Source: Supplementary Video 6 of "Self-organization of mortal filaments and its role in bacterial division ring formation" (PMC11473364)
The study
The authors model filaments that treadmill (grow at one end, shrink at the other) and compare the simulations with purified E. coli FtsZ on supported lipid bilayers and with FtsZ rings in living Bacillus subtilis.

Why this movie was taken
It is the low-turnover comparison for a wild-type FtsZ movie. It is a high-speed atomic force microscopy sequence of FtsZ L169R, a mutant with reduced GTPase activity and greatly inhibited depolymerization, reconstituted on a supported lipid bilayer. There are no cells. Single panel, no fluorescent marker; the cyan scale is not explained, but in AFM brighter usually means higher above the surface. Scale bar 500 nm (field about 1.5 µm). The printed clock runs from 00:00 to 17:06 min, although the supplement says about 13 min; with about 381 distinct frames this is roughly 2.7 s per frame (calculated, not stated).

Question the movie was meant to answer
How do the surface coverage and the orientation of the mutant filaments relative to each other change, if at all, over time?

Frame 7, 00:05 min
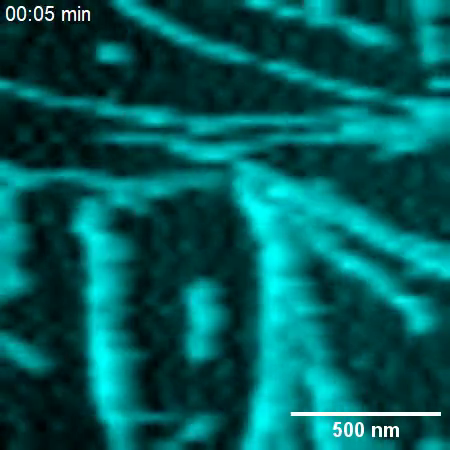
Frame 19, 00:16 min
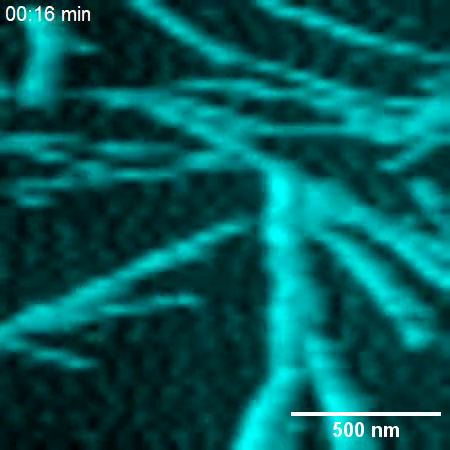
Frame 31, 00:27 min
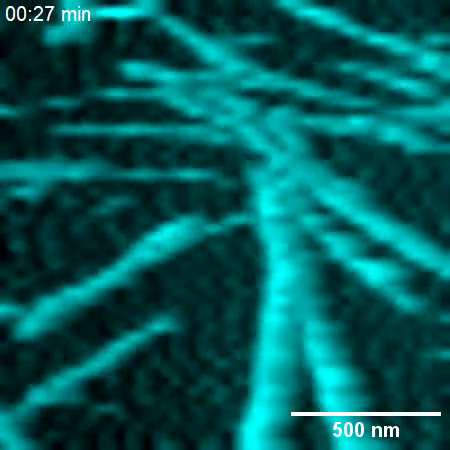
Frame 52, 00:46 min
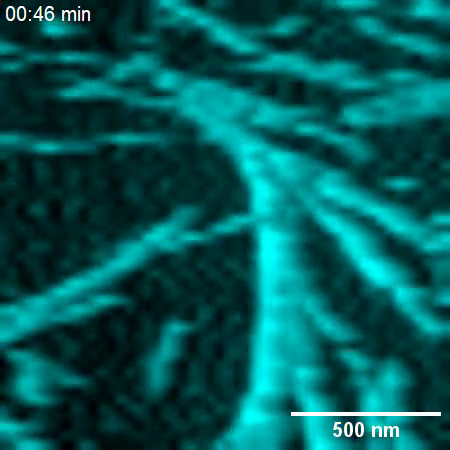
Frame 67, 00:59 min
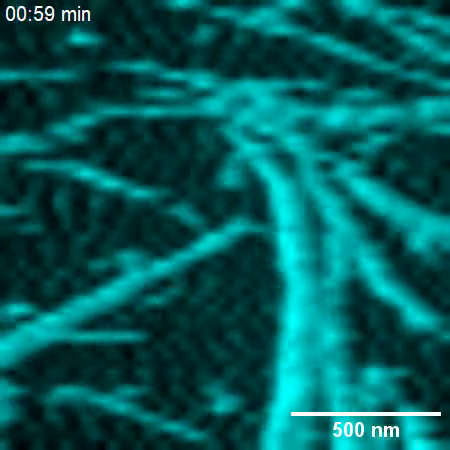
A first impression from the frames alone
A swing of one bundle within seconds may have set the direction of the whole left domain. At 00:05 the left bundle stands nearly parallel to the trunk. By 00:16 a slanted bundle pointing at the trunk has replaced it, and in the sampled frames afterwards left-hand strands remain transverse or slanted to the trunk. The later comet-like mismatch needs those transverse strands. Inference: in a low-turnover system, one early chance rearrangement on sparse membrane could be inherited as later filaments zip onto existing ones, so final order would depend on history. The slanted bundle itself frays by about 02:00, so inheritance would have to pass through its remnants, and strands entering from outside the field could have set the direction independently.

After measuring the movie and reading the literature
Bundle swings in seconds; its direction is lost
In one movie, one bundle of slow-turnover FtsZ filaments swings by about 60 degrees within seconds, but within about two minutes that patch has lost the bundle's angle and lies close to a sideways direction already present nearby, so there is no sign that the swing set the final pattern.

The test that would settle this claim, replicate mutant fields or a bundle turned on purpose, cannot be run: there is one swing in one L169R movie. The test that could be run came out against it.

The swing itself is seen. All kept frames differ, at 1.8 s spacing. One left-hand bundle's fitted axis goes 110, 109, 94, 92, 82, 77, 40, 32 degrees over 12.6 s while its centre and length stay roughly constant. A second measure has one step of 44 degrees, against a later step SD of 4.3 and a maximum of 14. This favours turning of one object over replacement, although a remnant upright piece persists and the tip could have pushed the bundle. Steep orientations fall from about half or more of the left-domain weight to almost none.

Inheritance is not supported. Strands at about -5 degrees were already present at the upper left before the swing. The first reader did not allow for drift, 150-280 nm upward in 216 s. Followed with that drift, the swung band falls from about 21 degrees to about 0 by 110-135 s and stays close to horizontal. Another slanted group comes in at the bottom edge with the drift, though no clean front enters from the left. Within the left domain, early and later directions agree no better than shuffled pairs, a weak test in so uniform a region; whole-field agreement does rise after the swing, but includes the trunk contrast.

I also tested whether new strands land along old ones. New signal is nearer old strands than empty membrane is, 44-48 against 80-82 nm, but disappearing signal behaves the same way, 43 against 73-77 nm, and the small angle match is likewise no better forward than backward. Templating is therefore not shown here, although it is published for other FtsZ preparations.

The arrested simulation keeps early local directions above chance and the ordering simulation does not, and Fig. S15 shows that final order depends on when turnover stops. General history dependence is thus the authors' own result. The swing was not found in the text and figures I read; Fig. 2d prints a pre-swing image.

The best account is one loosely attached bundle that turned, by thermal motion or tip force, in a patch that then relaxed to a nearby direction, which is also close to the image horizontal. The causes of both steps are untested. That the swing removed a steep competitor cannot be excluded; replicates with a rotated scan axis would test it.

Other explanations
Probabilities overlap, because some rivals concern the swing and others the later direction.
1. The swing set the domain direction (about 10%). For: steep orientation never returns as a population; occupancy of the band is continuous. Against: its angle was lost; transverse strands predate it; within the left domain, 10-40 s against 220-300 s agrees no better than shuffled (0.48 vs 0.53; not drift-corrected, weak because the domain is nearly uniform).
2. Strands from outside the field set direction (about 35%). For: a lower group comes in at the bottom edge with the drift from about 60-160 s, depending on the drift estimate, mostly at 10-23 deg. Against: no clean left-edge front; rows 330-440 passed 0.25 coverage almost together at columns 80-155 (72-86 s), last near the trunk (133-140 s).
3. The tip moved or aligned strands (about 30% for the swing). For: rotation is toward the image horizontal, presumably the fast-scan axis (inferred); 61% of left-domain weight lies within 15 deg of it; tips can disrupt even strong binding. Against: the trunk stays steep early, orientation right of it is broad, and wild-type AFM keeps steep filaments. Scan direction and force are not given.
4. One bundle left and another arrived (about 15%). For: the 1.8 s gap and a remnant upright piece. Against: progressive turning before the jump, same centre and length.

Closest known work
Nearest: PMC11473364 (source; opened): same movie; unresolved defects, and arrest time decides final order. Left as new: only the description of one fast swing whose angle was later lost.
PMC7914567 (opened): S. aureus FtsZ by HS-AFM on mica; a second filament tends to elongate along an existing one. That is the templating idea, which my test does not establish here.
PMC6566678 (opened): E. coli FtsZ tightly anchored on lipid thickens by side addition into oriented dense layers; no early swing in the passages read.
PMC6917738 (opened): ZapA makes FtsZ networks persistent; different cause.
PMC7496922 (opened): HS-AFM tip effects on binding; not FtsZ.
PMC9098913 (opened): no match for AFM or L169R.

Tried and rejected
Came out against templating: new persistent signal is nearer old strands than empty membrane is (37 vs 75 nm; 9-10 of 10-11 windows with a rim removed), but the time-reversed control is nearer in 10-11 of 10-11 windows, so proximity may be jitter. New signal matches its nearest old strand slightly better than a random old pixel (median difference 8.5-9.8 vs 11.0-13.4 deg), but so does disappearing signal (6.9-7.4 vs 8.7-10.7 deg).
Came out against inheritance: within-domain memory not above null; band angle lost.
Partly for memory: whole-field mutant agreement with 220-300 s is 0.24 vs null 0.26 before the swing, 0.42 vs 0.30 at 10-40 s, 0.51 vs 0.25 at 40-80 s, but it is not drift-corrected and includes the trunk-versus-transverse contrast.
Positive control: the arrested simulation shows early memory (0.54 vs 0.23, frame 9 against last).
Rejected: repeated frames at the swing; clean entry front from the left edge.

